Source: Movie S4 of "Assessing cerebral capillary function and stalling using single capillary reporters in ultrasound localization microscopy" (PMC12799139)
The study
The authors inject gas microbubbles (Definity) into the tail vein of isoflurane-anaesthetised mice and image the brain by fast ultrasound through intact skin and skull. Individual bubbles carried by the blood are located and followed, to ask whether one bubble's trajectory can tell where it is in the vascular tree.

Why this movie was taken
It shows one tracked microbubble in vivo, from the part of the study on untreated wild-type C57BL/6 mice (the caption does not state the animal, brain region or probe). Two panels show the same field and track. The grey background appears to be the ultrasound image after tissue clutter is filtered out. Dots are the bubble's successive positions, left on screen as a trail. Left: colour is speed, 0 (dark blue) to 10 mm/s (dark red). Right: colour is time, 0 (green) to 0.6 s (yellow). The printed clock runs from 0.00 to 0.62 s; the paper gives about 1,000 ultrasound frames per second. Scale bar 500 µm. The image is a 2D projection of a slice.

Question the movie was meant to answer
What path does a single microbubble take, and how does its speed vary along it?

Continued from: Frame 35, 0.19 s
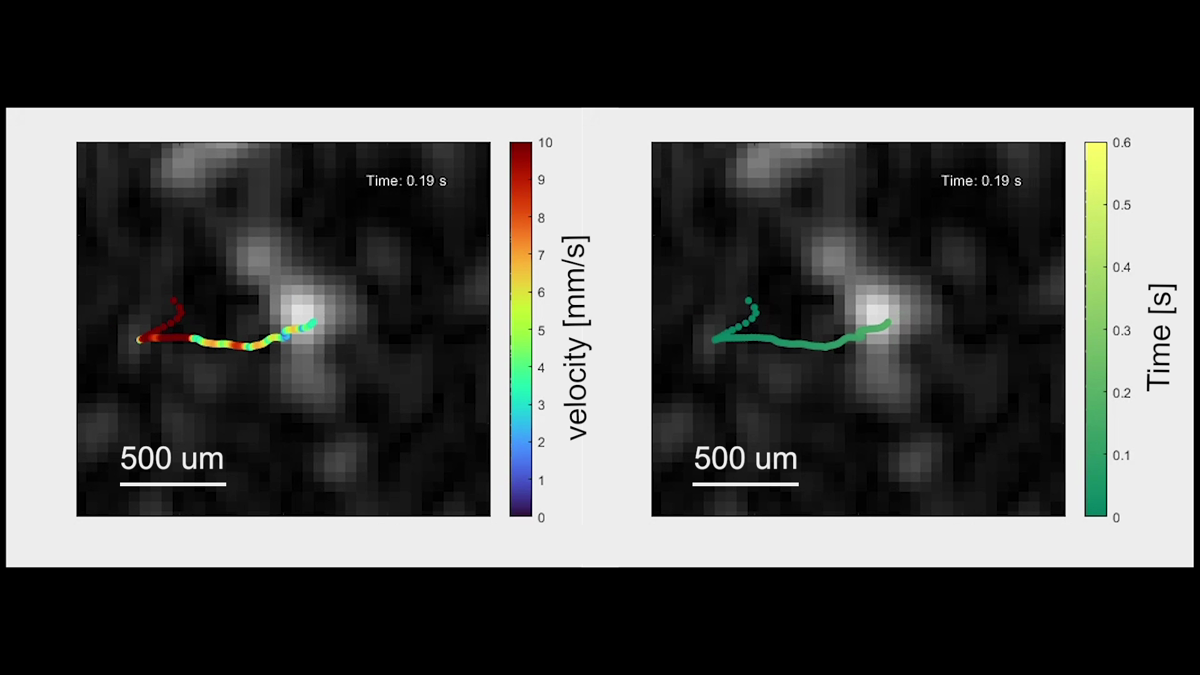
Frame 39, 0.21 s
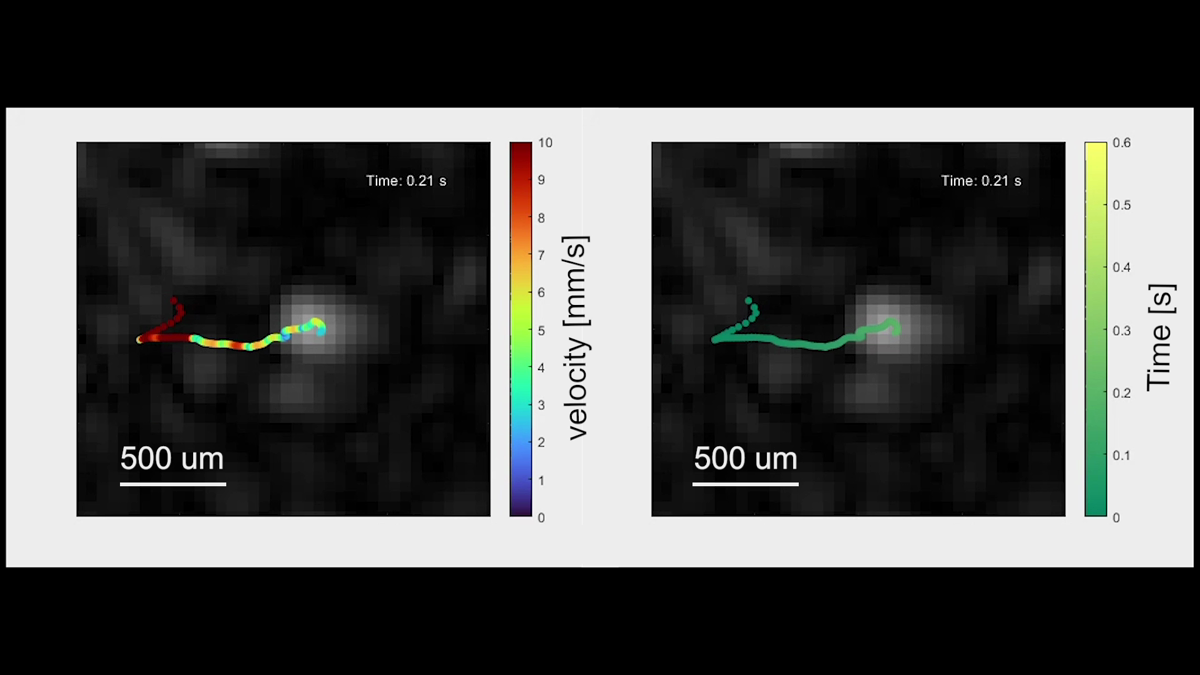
The blood turns the bubble through a tight hook and then slows it, which could mark passage into a smaller, more winding branch. The path crests, swings through more than a right angle within a few tens of micrometres and ends pointing slightly back. It covers roughly 70–80 µm in about 0.02 s, averaging near 4 mm/s. Assigned speed rises to about 6 around the crest, then falls to about 2.5–3 as the latest steps shorten.

In other work mean speed falls from 4.3 to 1.1 mm/s over the first four capillary branches after an arteriole (PMC10362155), so slowing after such a turn would fit passage from one branch to the next. A vessel looping out of the slice would look the same, as at the earlier jog, and a venule is not excluded.

The overlapping echo separates, leaving a compact but dimmer one. It turns back across the path along with the hook, keeping about its earlier sideways offset along the vessel, so the hook is fairly secure. It moves farther across than the track does, so the exact curve is less certain.

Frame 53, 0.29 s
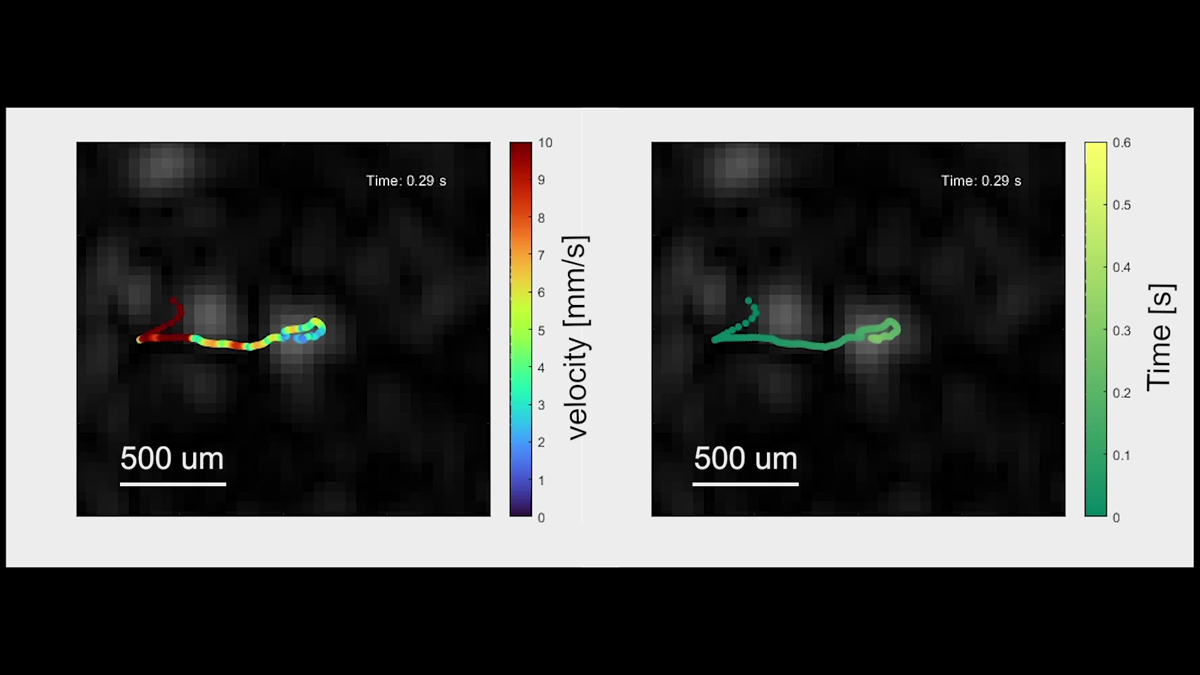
The blood now carries the bubble at a sustained slow pace, the best sign so far that it has entered a precapillary or capillary vessel. It completes the hook and runs back roughly parallel to its incoming path, some tens of micrometres away. It covers only about 110–120 µm in 0.08 s, averaging near 1.5 mm/s. Most of that advance comes in the first 0.05 s, at about 2 mm/s, as reported for the second or third capillary branch after an arteriole (PMC10362155); afterwards the positions pile up, edging slightly the other way. Assigned speeds stay mostly at 1–4, where small position errors can inflate them.

This outlasts the earlier pause, and the drop follows a steep turn, as expected when flow is divided among narrow, winding branches. A vessel running across the slice could still hide motion, especially in the final pile-up, which is too brief to call a stall.

The echo shifts back with the track by a similar distance, which supports the return path. Its stretched shape at times suggests overlap with another bubble, so fine detail remains uncertain.

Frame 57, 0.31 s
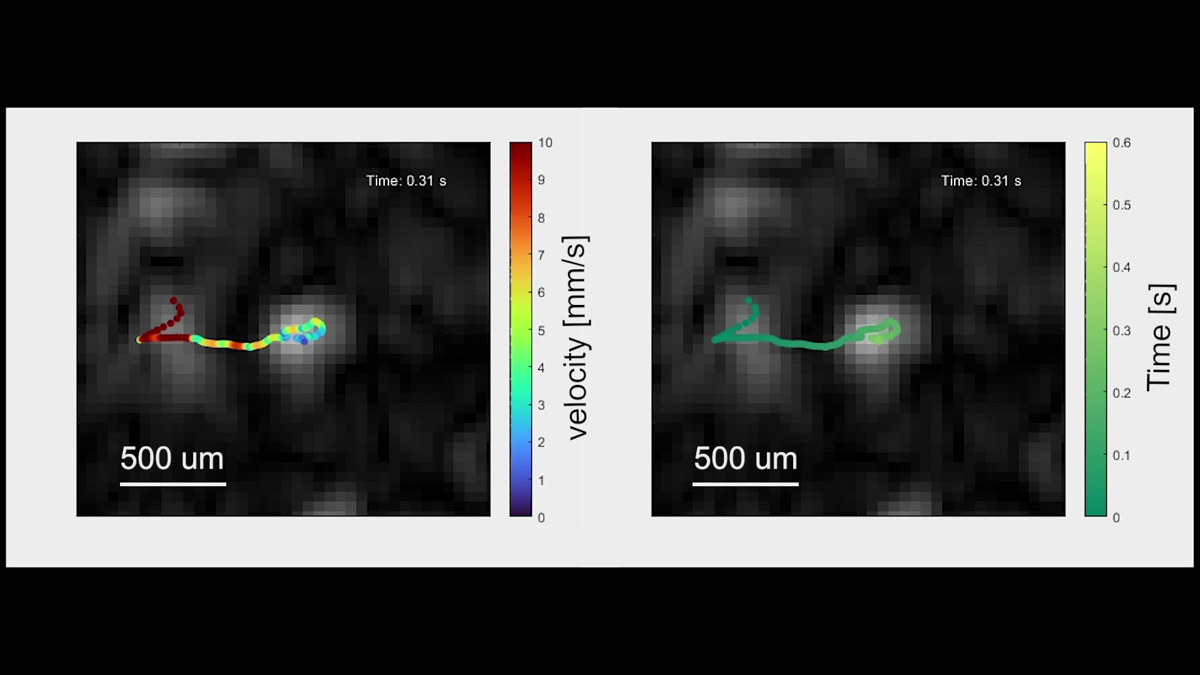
The blood now barely carries the bubble forward, which fits a narrow precapillary or capillary vessel somewhat better than the faster branch before it. Over about 0.02 s the track end shifts by no more than about 10–20 µm, so net speed is around 1 mm/s or less. The assigned speed includes a value near 1 mm/s, among the lowest so far. With the pile-up already under way, the bubble has hardly advanced for roughly 0.05 s, a little longer than the earlier pause that ended in renewed fast flow.

The echo stays in place and ends bright and compact, so the bubble has probably not been lost. Echoes elsewhere in the field keep changing, which suggests a local slowing and not a general pause in flow, though some of that may be flicker. A vessel running across the slice could still hide motion, and a brief hold-up at a branch or behind a blood cell is possible. It is too early to call this a capillary stall.

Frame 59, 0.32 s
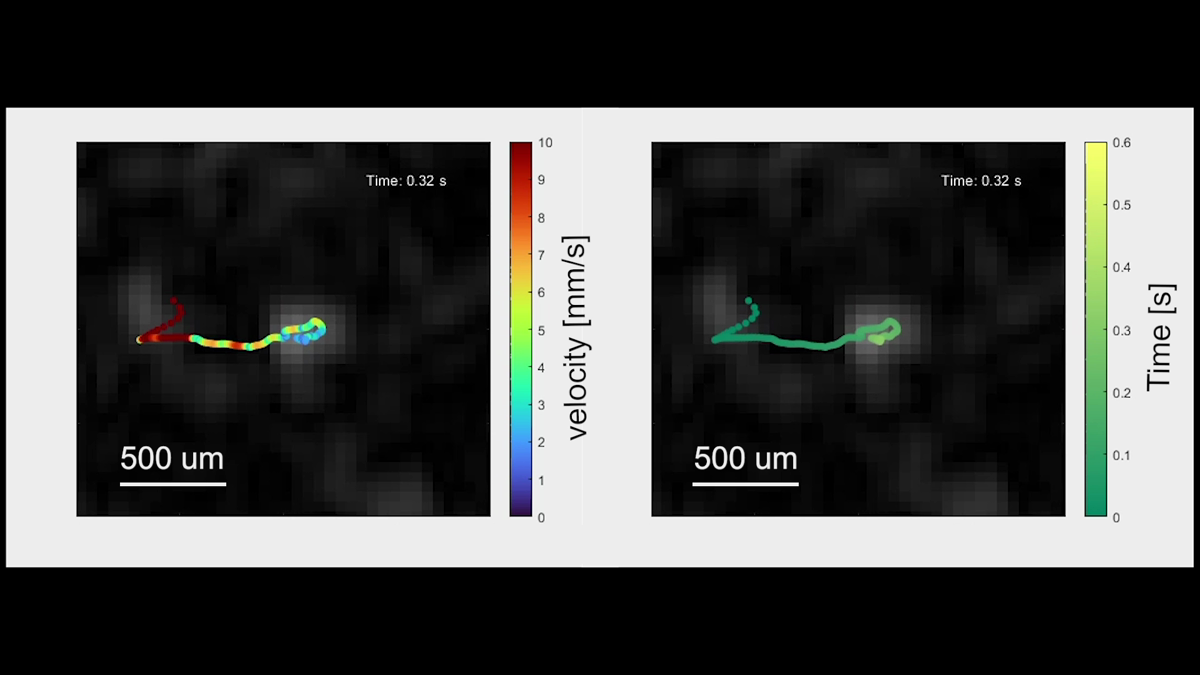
The blood still holds the bubble almost in place, which slightly strengthens the reading of a narrow precapillary or capillary vessel. Over roughly 0.01–0.015 s, the end of the track shows no clear advance, so net speed in the imaging plane is probably below 1 mm/s. The newest assigned speeds are nearer 2 mm/s, but without matching net progress they are more likely position error than flow. The hold-up has now lasted about 0.06 s, clearly longer than the earlier pause that ended in fast flow.

The bubble's echo stays put while neighbouring echoes shift or fade, so flow probably continues in other vessels and the slowing is local. The echo then dims together with the whole field, so this does not suggest that the bubble is dissolving or leaving the slice. A vessel running across the slice could still hide motion, and this remains too brief to call a stall.

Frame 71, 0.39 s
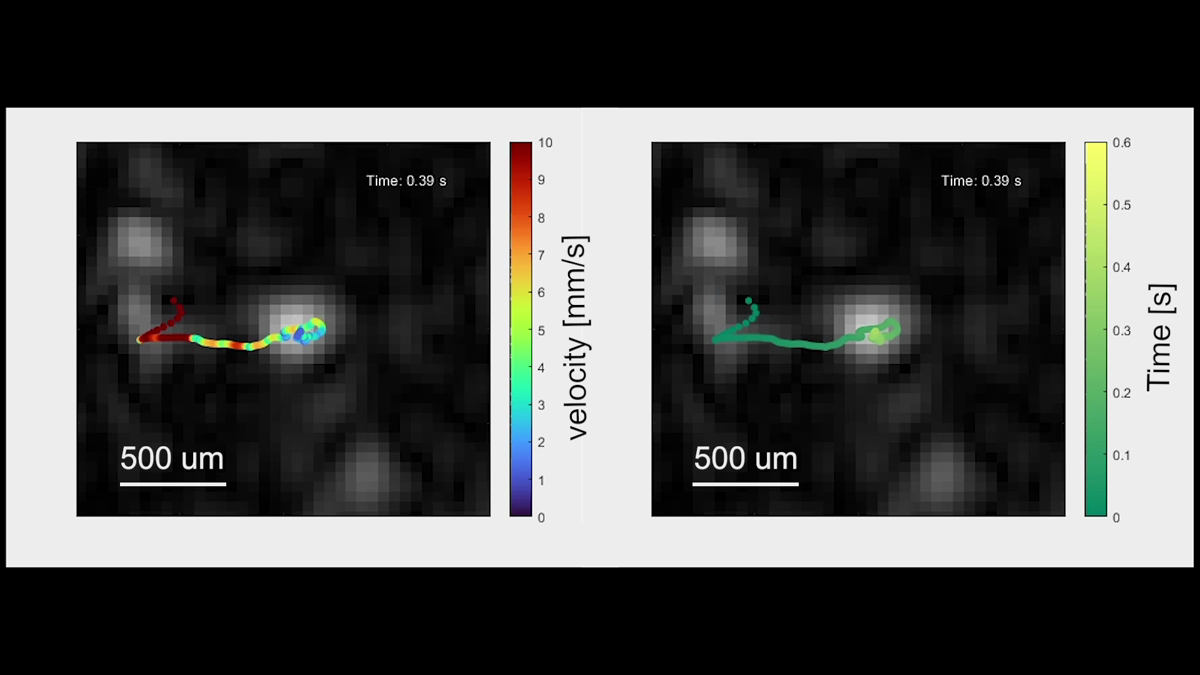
The blood now carries the bubble at a truly capillary-like pace, the strongest support yet for a narrow capillary or precapillary segment. Over about 0.07 s the track end shifts about 45 µm, near 0.7 mm/s net, against a mean of about 1 mm/s for mouse cortical capillaries in other work (PMC10362155). The bubble first swings back about 35 µm within roughly 0.02 s, with assigned speeds up to about 3 mm/s. It then creeps only some 25 µm toward its own incoming path, with assigned speeds near or below 1 mm/s, the lowest so far.

The slow phase has lasted about 0.12 s, roughly a mouse heartbeat under isoflurane, so a low point in arterial pulsation is now a weaker explanation. The echo stays compact and bright for most of the interval, while echoes elsewhere come, go and shift, so the slowing still looks local. Its centre moves with the track, making the sideways creep plausible, though brief stretching suggests overlap.

Flow across the slice could still hide motion. Capillary stalls in other work typically last seconds or longer (PMC12340613), so this remains slow passage or a brief hold-up.

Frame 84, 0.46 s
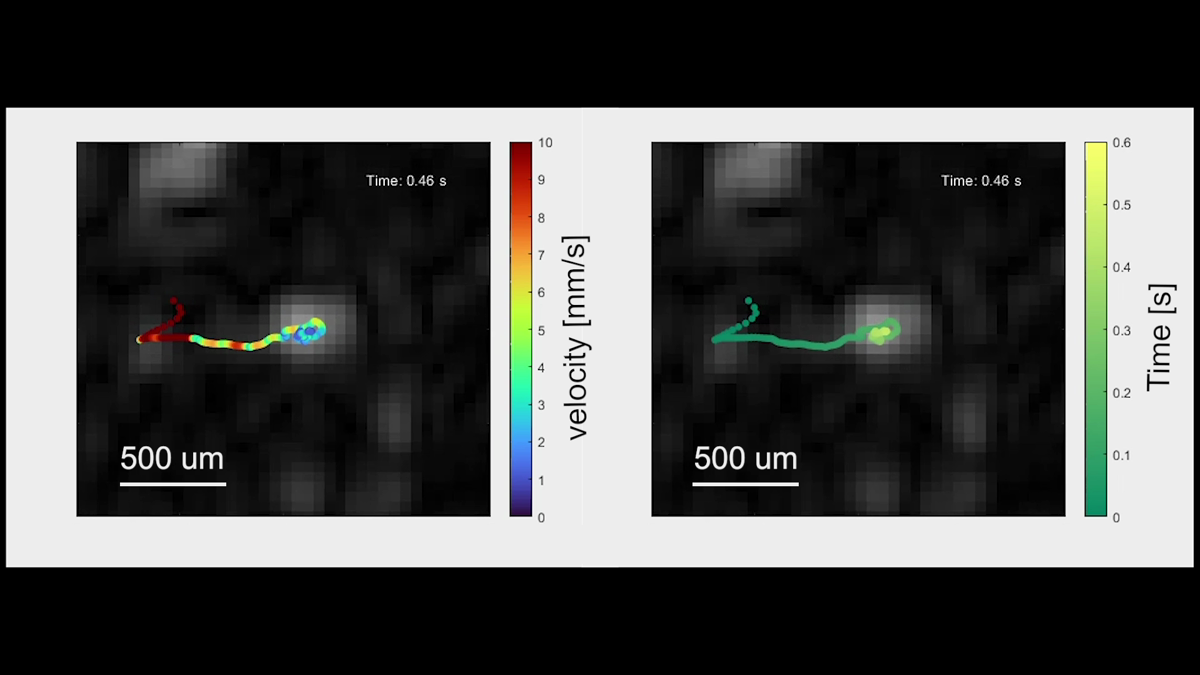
The blood keeps the bubble at capillary pace, and the slow phase has now lasted about 0.2 s. That is longer than a typical mouse heartbeat under isoflurane, so a passing low in arterial pulsation is an even weaker explanation, and a narrow capillary or precapillary segment fits better. Over about 0.07 s the bubble drifts only some 50 µm, near 0.7 mm/s net. Most of that comes in one short move near the middle of the interval, and several assigned speeds on either side fall below 1 mm/s.

The drift runs back toward the hook, within the area the track already encloses. A winding capillary overlapping itself in projection would give this, and true reversal, known in some capillaries in other work, is possible. Position error can scatter individual points, but the echo's centre shifts the same way, so the drift is probably real; brief broadening suggests overlap with another bubble.

Neighbouring echoes still come and go, consistent with continuing flow elsewhere. Motion across the slice stays hidden, and the slow drift argues against a complete stall.

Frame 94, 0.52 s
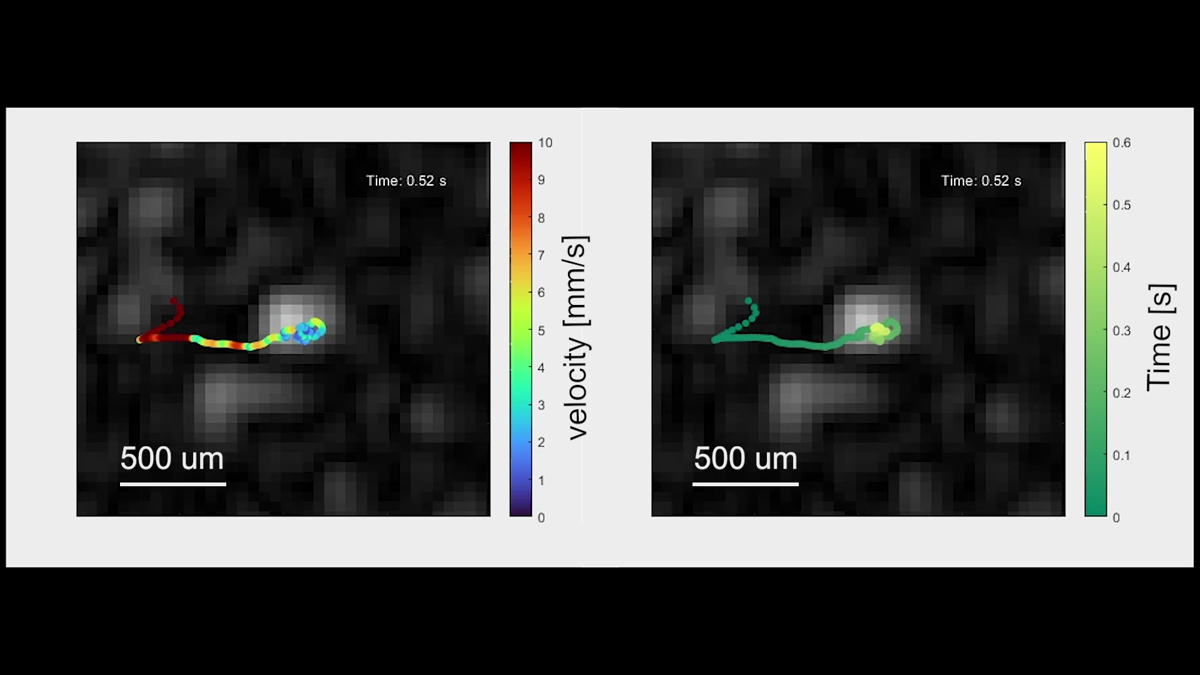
The blood still moves the bubble at capillary pace, and this slow phase has lasted about 0.25 s, roughly two mouse heartbeats under isoflurane. That fits a narrow capillary or precapillary segment and makes arterial pulsation unlikely as the cause. Over about 0.06 s the bubble drifts some 45 µm, near 0.8 mm/s net, now away from the hook and so opposite to its previous drift. At first it hardly advances, with assigned speeds near 0.6 mm/s; in the last 0.02 s it moves off steadily and assigned speeds pass 2 mm/s.

The turn back could be a winding capillary crossing over itself in projection or a brief hold-up behind a blood cell that is now clearing. Flow across the slice would look similar. The steady drift argues against a stall.

The echo stays bright, so the bubble is probably intact. Its centre lies some 60–70 µm beside the newest positions, but that offset has hardly changed since the bubble was moving fast, and the echo shifts with the track. The drift is therefore probably real. Other echoes come and go, so flow probably continues elsewhere.

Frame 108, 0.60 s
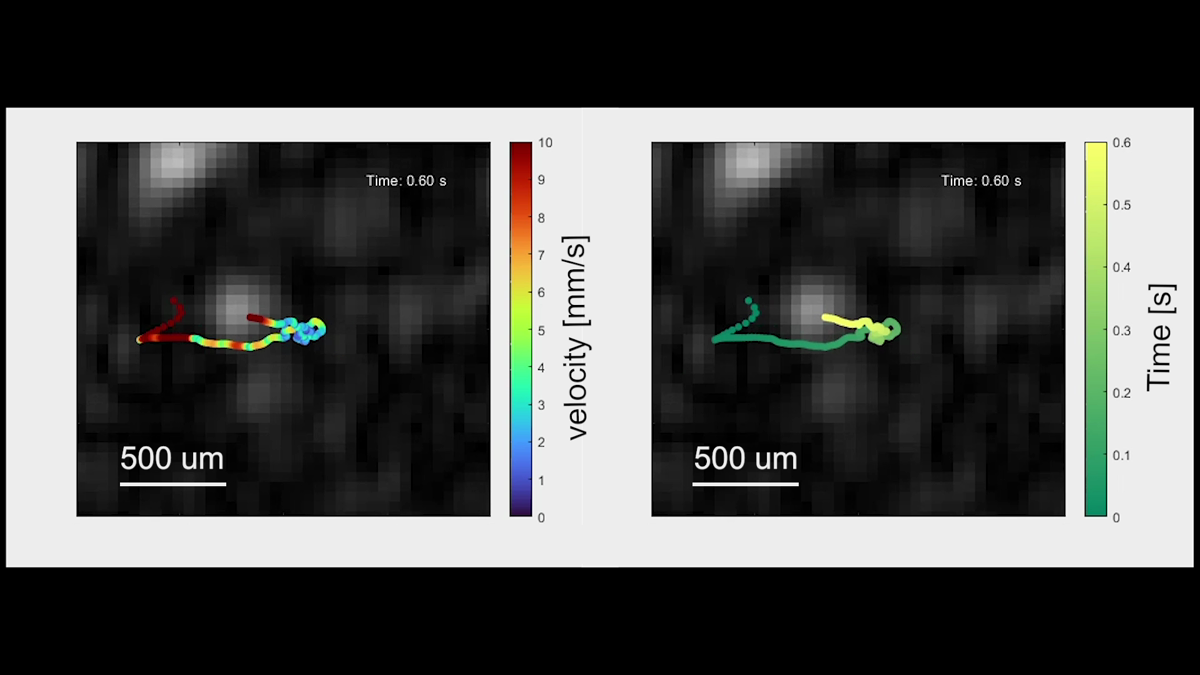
The blood is now speeding the bubble out of the slow segment, as expected if capillary flow is merging into a collecting venule. At first the bubble moves about 85 µm in 0.045 s, near 2 mm/s. It then advances near 3 mm/s for about 0.02 s, doubles to near 6–7, and makes its last step at about 10 mm/s. The assigned speed climbs to the top of the scale in step with this advance, so both the acceleration and the peak are supported.

The new path leaves the knot and runs back roughly parallel to the incoming vessel, reaching about 130 µm from it, without retracing it. That favours a separate vessel over backflow. Fast inflow, roughly 0.3 s of slow passage and fast outflow together suggest an arteriole-to-capillary-to-venule transit, and argue against a lasting stall.

A vessel crossing the slice and returning, or the tracker switching bubbles during the slow phase, remains possible. During the exit itself one echo moves continuously with the track, at about the offset seen throughout, so a switch here is less likely.

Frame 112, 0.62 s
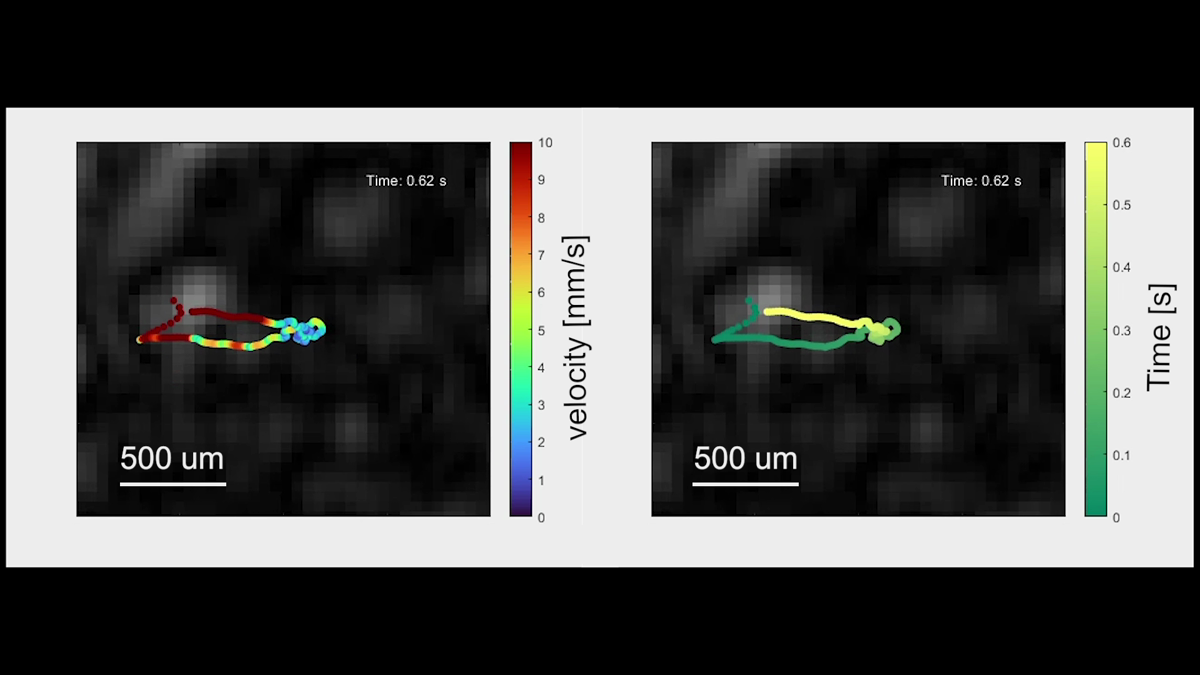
The blood now sweeps the bubble away in a fast, straight vessel, completing a fast–slow–fast passage that best fits arteriole to capillary to venule. The track gains roughly 270 µm in about 0.02 s, averaging about 12 mm/s, and the assigned speed stays at the top of the scale. Merging branches would speed flow this way, but such a steep rise implies quick entry into a sizeable vessel. In other work venules of the mouse cortex average only about 2.4 mm/s (PMC10362155), so a small venule is unlikely and the vessel type is inferred from the order of events more than from the speed.

The bubble travels opposite to its inflow, about 120–140 µm from the parallel incoming leg, as expected of a neighbouring draining vessel. The track ends about 30 µm from its own earliest leg, which heads onward in the same general direction. That first leg, fast and without a clear echo, could belong to this draining vessel and another bubble, though in projection this is a guess. The echo advances with the track at about the usual offset. No lasting stall occurred, though a switch between bubbles during the slow phase, or hidden motion across the slice, cannot be excluded.

